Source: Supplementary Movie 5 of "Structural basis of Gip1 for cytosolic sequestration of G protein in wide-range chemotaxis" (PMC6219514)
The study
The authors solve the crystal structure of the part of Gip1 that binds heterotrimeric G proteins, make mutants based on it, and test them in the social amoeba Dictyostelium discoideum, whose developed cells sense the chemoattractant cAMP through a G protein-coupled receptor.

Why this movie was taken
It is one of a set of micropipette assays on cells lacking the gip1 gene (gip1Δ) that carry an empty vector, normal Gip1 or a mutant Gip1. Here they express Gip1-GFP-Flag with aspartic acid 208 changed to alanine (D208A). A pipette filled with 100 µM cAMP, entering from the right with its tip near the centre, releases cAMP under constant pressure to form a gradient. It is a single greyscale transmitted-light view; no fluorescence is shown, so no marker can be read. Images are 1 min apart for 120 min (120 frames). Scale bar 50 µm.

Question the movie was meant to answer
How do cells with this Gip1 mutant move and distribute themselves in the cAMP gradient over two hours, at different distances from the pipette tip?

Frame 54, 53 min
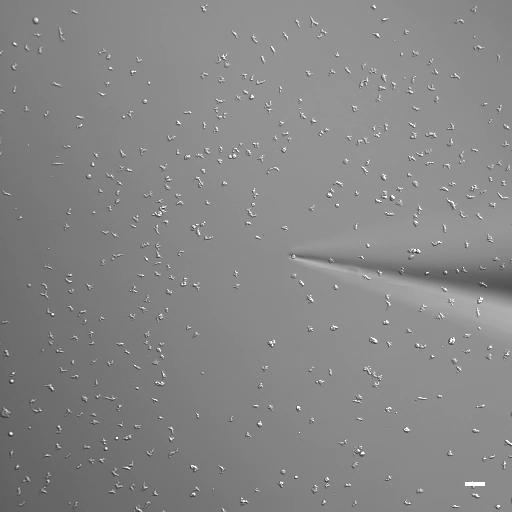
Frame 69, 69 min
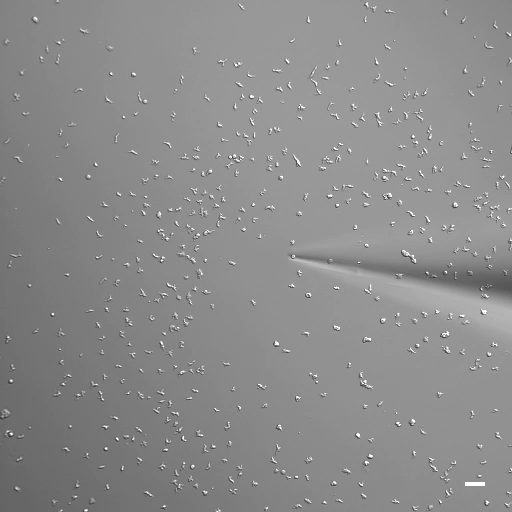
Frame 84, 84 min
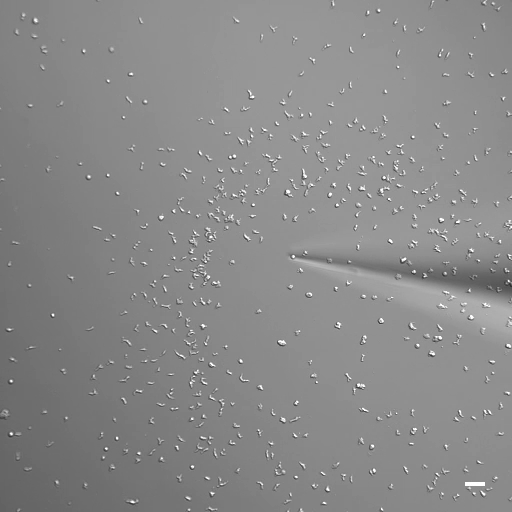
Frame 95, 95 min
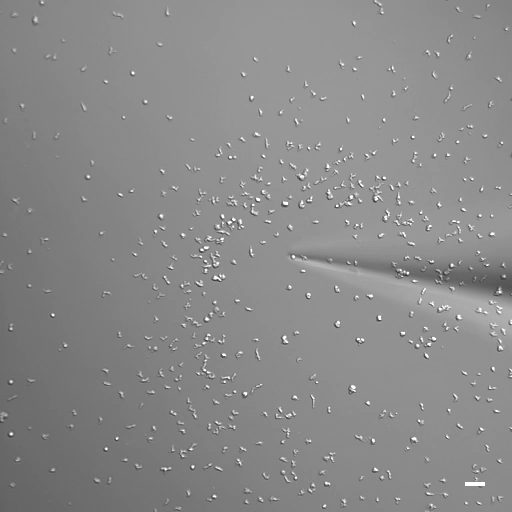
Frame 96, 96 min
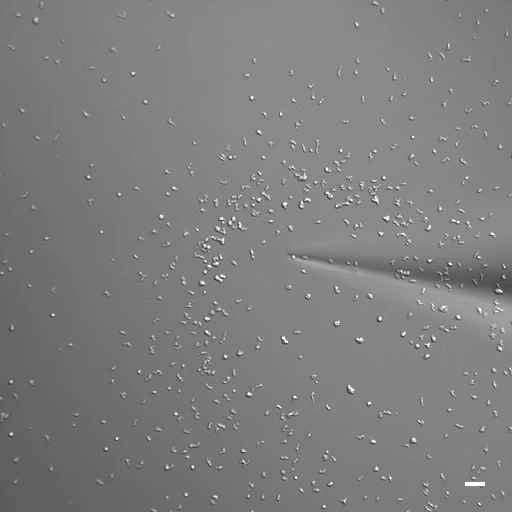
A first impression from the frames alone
The distance at which steering fails is not fixed: ground that was unresponsive at 53 min is crossed later. Seen and measured in the notes: at 53 min, cells 230-280 µm away net little more than 1 µm/min and those within 200 µm little or nothing. By 69 min the dense edge has crossed 230-280 µm at 2-3 µm/min, and at 96-102 min cells 120-220 µm away net about 2 µm/min. The edge ends at 150-160 µm, still creeping. Inference: a fixed dose limit in a steady gradient does not predict this. Mutant cells may adapt slowly and extend their range, the packed band may degrade cAMP and pull the limit inward, pipette output may fall, or later arrivals may be more capable or more developed. Slow adaptation would imply a Gip1-independent route to range extension.

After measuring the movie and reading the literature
Early inner cells stay put; newcomers fill in
The ring of mutant amoebae closes on the chemical source mainly because newcomers keep arriving. None of 8 early cells that could be followed near the source later moved in, so this movie does not clearly show that the stopping distance changes.

Tests that cannot be run come first: no tracer channel, no second density, no pre-exposure and one movie per line. So the cause of any change is untested.

The first reader saw the ring of D208A cells close in and inferred that the distance at which steering fails is not fixed. The closing is real: the 20th closest cell moves from 250 µm at 53 min to 160 µm at 119 min. The premise is weaker. At 53 min, cells 230-280 µm away already moved inward at 2.29±0.57 µm/min (n=17), and at 120-200 µm speed was the same early and late, 0.84 (n=13) and 0.95 (n=37).

The mean at 200-280 µm does rise around 60 min, largely because different cells are measured. Of 8 early inner cells that could be followed, none later moved in by over 40 µm; the same count gives 8/13 in vector, 8/15 in ΔC-tail and 20/26 in WT. Some of the 8 look inert, and most early tracks were lost, so this says they did not improve, not that they could not. Arrivals do not speed up at fixed distance (-0.22 per 30 min [-0.68, 0.24], 185 tracks). The radius at which mean speed reaches 2 µm/min stays at 210-225 µm from 60 min.

My forward model, used first as strong support, fails its own check: it runs too far inward over long times. Comparing early with late steps is fairer. From 77 to 95 min they give almost the same ring in D208A, but differ in vector by 11-25 µm. Several results leave room for a modest early shift: 255 to 210 µm with overlapping intervals, a slightly better fit over 53-71 min with 30 µm added, a small rise in slow cells, and an all-cell trend that cannot exclude about 60 µm per 50 min. I put such a shift at 25%.

The better lead is elsewhere: in the vector and ΔC-tail movies the radius moves in (335 to 180, 250 to 110 µm). But D208A should behave likewise and does not clearly do so, and far cells speed up too.

The paper shows the near-tip defect by distance, not by time (Fig. 7). Attractant breakdown is a known way to widen range (PMC7066204) but is not shown here. Next: follow checked, living early cells with the ATTO 633 channel at two densities in vector and D208A cells.

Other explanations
1. General onset or maturation (contributes to the first hour, about 60%; overlaps with the main explanation). For: inward speed at 500-640 µm climbs from about 0.9 to 3-4 µm/min in all 4 movies, WT included. Against: in the main movie the outermost zone is at its plateau by 30-45 min while 240-280 µm rises at 60-75. Development itself is inferred.
2. A small inward shift of the limit before about 70 min, of any cause (about 25%). For: 255 -> 210 µm with overlapping intervals and points b-e above. Against: steady afterwards.
3. Of which slow adaptation of single cells (about 8%): 0/8 early cells moved in, but some may be inert.
4. Of which cAMP breakdown by packed cells (about 8%): closing coincides with packing, but the radius holds while peak density rises from about 6 to 9 per 10^4 µm2. Density not varied.
5. Of which falling output (about 5%): a lasting fall should keep moving the radius; it does not after 60 min. Tracer not shown.
6. Tracking or focus artefact (about 8%): sharpness falls after 80 min; crowding breaks or swaps tracks.

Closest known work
PMC6219514 (source, passages and Fig. 7 opened): same cells and distance-dependent failure; no time axis.
PMC8369479 (passages opened): review; gip1Δ cells fail at high cAMP, explained by saturated G protein activity; no time change in passages read.
PMC7066204 (passages opened), nearest for a moving limit: breakdown of attractant widens usable range after a delay. Mostly simulation and folate; no pipette, no gip1Δ.
PMC4794234 (abstract only): self-generated gradients.
PMC8362602, PMC9630474, passages opened: Ras inhibitors set the concentration range; different genes, short assays.
PMC3795335 (passage opened): receptor phosphorylation; 1 µM pipette.
Left as new: only the untested vector/ΔC-tail lead below.

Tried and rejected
Absolute forward prediction as proof of a fixed field: withdrawn, because the model overshoots inward when tested against itself; only the early-versus-late comparison is kept. Density threshold as band edge: too noisy inside 160 µm. First founder test (7 pairs, 0.24 -> 0.22 µm/min, p=0.375) is too small alone; replaced by the displacement count. A six-cell count in a narrower sector (0/6 versus 6/10 vector) agrees. One run returned nothing. Literature searches found no pipette study of a moving limit; limited search.

